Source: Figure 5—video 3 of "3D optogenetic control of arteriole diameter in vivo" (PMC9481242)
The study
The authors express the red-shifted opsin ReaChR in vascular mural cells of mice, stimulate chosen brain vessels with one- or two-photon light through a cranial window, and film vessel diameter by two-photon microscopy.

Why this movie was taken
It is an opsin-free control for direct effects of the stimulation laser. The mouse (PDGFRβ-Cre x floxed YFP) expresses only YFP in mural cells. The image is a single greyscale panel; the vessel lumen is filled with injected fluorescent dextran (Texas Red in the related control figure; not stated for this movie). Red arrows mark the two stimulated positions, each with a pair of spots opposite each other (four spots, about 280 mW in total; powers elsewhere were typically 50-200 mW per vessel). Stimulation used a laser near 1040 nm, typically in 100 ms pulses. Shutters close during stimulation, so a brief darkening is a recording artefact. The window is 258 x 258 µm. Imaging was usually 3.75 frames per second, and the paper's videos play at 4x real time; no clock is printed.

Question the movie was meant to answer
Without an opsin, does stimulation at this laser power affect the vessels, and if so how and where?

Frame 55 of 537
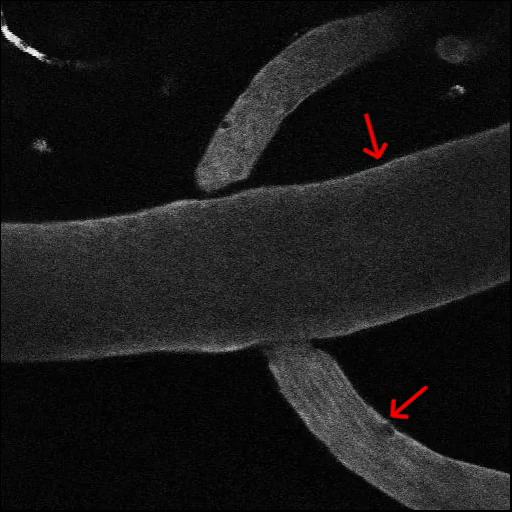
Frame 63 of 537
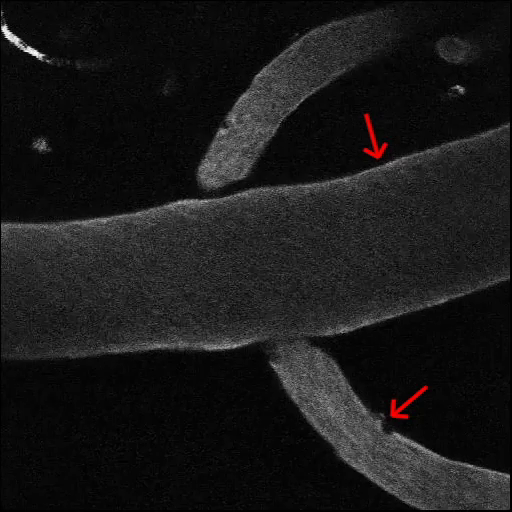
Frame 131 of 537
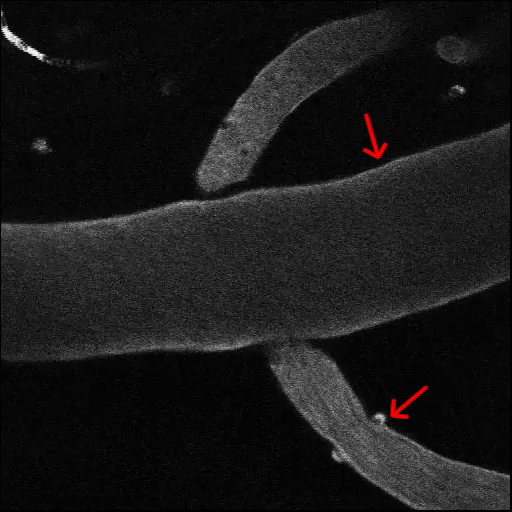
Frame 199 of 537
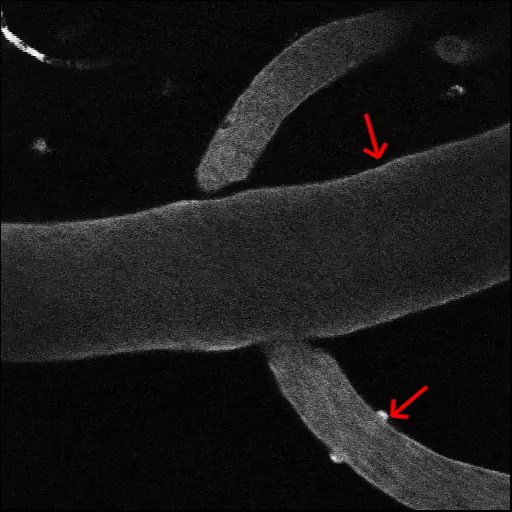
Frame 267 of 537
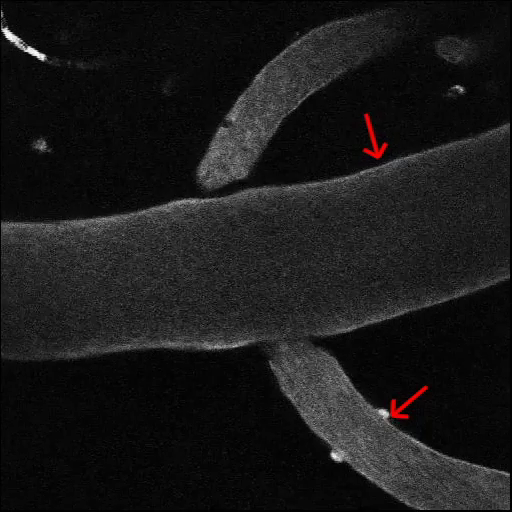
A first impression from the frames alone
The small first void outlasts the large second one, the reverse of what simple gas dissolution predicts. Seen: the first dark spot (about 4-5 µm) moves out of the lumen as the wall narrows and becomes a ring with a dark centre, clear at frames 77-108 and filling in over about frames 123-154, so the core lasts roughly 10 s. The second void (about 10-12 µm) shrinks at 405 and 411 and has closed by about 419, roughly 2 s. Established: a smaller free gas bubble should dissolve faster than a larger one. Inference: the two dark objects probably differ. The second suits residual gas or a collapsing cavity. The first suits a dye-excluding cell or wall pocket whose shell stains first and whose interior fills slowly, which might report membrane permeabilisation and dextran entry in a single wall cell.

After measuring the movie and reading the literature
Two laser wounds probably mistaken for one hole
In one laser-injured brain vessel, the small dark spot that seemed to outlive a bigger one is probably two neighbouring things, a short-lived dent in the wall and a separate blister that slowly brightens, so it does not show small bubbles outlasting large ones.

The deciding tests, a z-stack, reflectance and a second dye, do not exist for this movie, so identity and mechanism are inferred; everything rests on one vessel.

The first reader compared a small dark spot after pulse one with a large void after pulse two, and found the small one lasting about five times longer, contrary to simple gas dissolution. The pieces are visible, but the comparison probably joins two objects.

Image by image (each stored twice), pulse one leaves a dye-excluding patch about 5 µm across at the arrow-side wall. It is enclosed for about 0.8 s, opens to the dark outside as the lumen narrows, and is gone by frame 73, under 2.7 s after the pulse. The ring forms about 6 µm along the wall at frames 65-67. Ring and notch are resolved together in 3 of 4 images at 65-71 and weakly in the fourth, and the ring's centre held lumen-level dye at 55 and 59. The opposite wall grows a similar ring with no void detected in 13 images. Against this, the void and ring site cannot be separated in the three images at 57-61. I hold 'two objects' at 75%; one object that moved or split is not excluded.

Slow filling is real: ring-core brightness rises, noisily, from about half of lumen to lumen level over about 12-17 s. Its rim reaches about three times lumen, more than simple dextran entry would be expected to give. A permeabilised wall cell is therefore neither shown nor excluded.

All three second-pulse voids follow the ordinary order. About 5 µm closes in 0.3-0.5 s, 8.6 µm in 1.3-1.6 s, and about 20 µm in Figure 5-video 1 takes 6-7 s. A dissolution estimate with assumed constants gives the same order but about half the life of the two smaller voids. The first void, also about 5 µm, outlasted its size-match, so it is probably not plain gas; that part of the reader's contrast stands. Lifetime alone cannot settle it: albumin extended laser-bubble life from 0.17 s to 26 s in PMC9643501. Videos 2, 4 and 5 show no new void.

The source paper reports high-power damage and leakage and captions this movie as trauma; the passages and figures examined (4, 5, 5 supplement 1) show no voids or rings.

So the idea that the dark cores differ is supported; the 10-s reversal, and the single permeabilised cell built on it, are not. What remains is slow-brightening wall blebs at two spots of one vessel, a modest case of a known kind of injury.

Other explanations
1) One permeabilised wall cell, dark at 55 and later filling with dextran (first reader): about 12%. For: void and ring site not separable at 57-61; core rises to lumen level. Against: two objects together at 65-71; lumen-level dye at the ring centre at 55 and 59; rim about 3x lumen, more than simple filling would be expected to give (inference). Test missing: impermeant dye, membrane label.
2) One protein-coated gas bubble throughout: about 5%. For: PMC9643501 reports mean maximum lifetimes of 0.17 s in PBS and 26 s in PBS-BSA for laser bubbles of 1-10 µm, so long life cannot exclude gas. Against: ring core half-bright from the start, displaced position. Test missing: reflectance.
3) Out-of-plane motion of the narrowing vessel making or hiding the notch: about 25% as a contributor, especially to its loss between 71 and 73. Test missing: z-stack.
4) Platelet or thrombus material or injury fluorescence as the bright ring: not separable from a bleb with one channel.
5) Duplicate frames, compression or shutter artefact as the cause: unlikely; the void is followed through 10 consecutive images (53-71) and no void appears at the same site in video 5.

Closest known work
Nearest opened: PMC9643501, femtosecond-laser gas bubbles of 1-10 µm, lasting from about 0.1 s to 26 s depending on protein coating, often left near cells. Same: micrometre dark objects after near-infrared pulses, with size and coating setting their life. Differs: culture media, energetic single pulses, no vessel.
PMC3197572 (opened): femtosecond rupture of penetrating arterioles, plasma leakage and dark RBC cores. Same: laser wall rupture and leakage. Differs: about 100 µm hematomas, no micrometre voids or filling rings in the passages read.
PMC11406265 and PMC6362239: not opened, search openings only.
Left as new: slowly brightening wall rings after a non-leaking first pulse, at 2 sites of one vessel.

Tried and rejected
Enclosed-core depth by morphological reconstruction was too noisy on the ring; local core/lumen values were used. Half-maximum diameters in a check start at the darkest pixel and underestimate off-centre voids; area-equivalent values from a check are preferred. Video 1 first-pulse segmentation picked up outside tissue and was discarded. The added hole detector finds the known voids at 53-59 and 403-411 but also flags small 15-25 px spots before the pulse and persistent dark gaps at vessel edges, so only new holes at the spots were counted. Searches for laser-made vessel bubbles and dye-filling wall blebs found no direct match; absence from these searches is weak evidence.

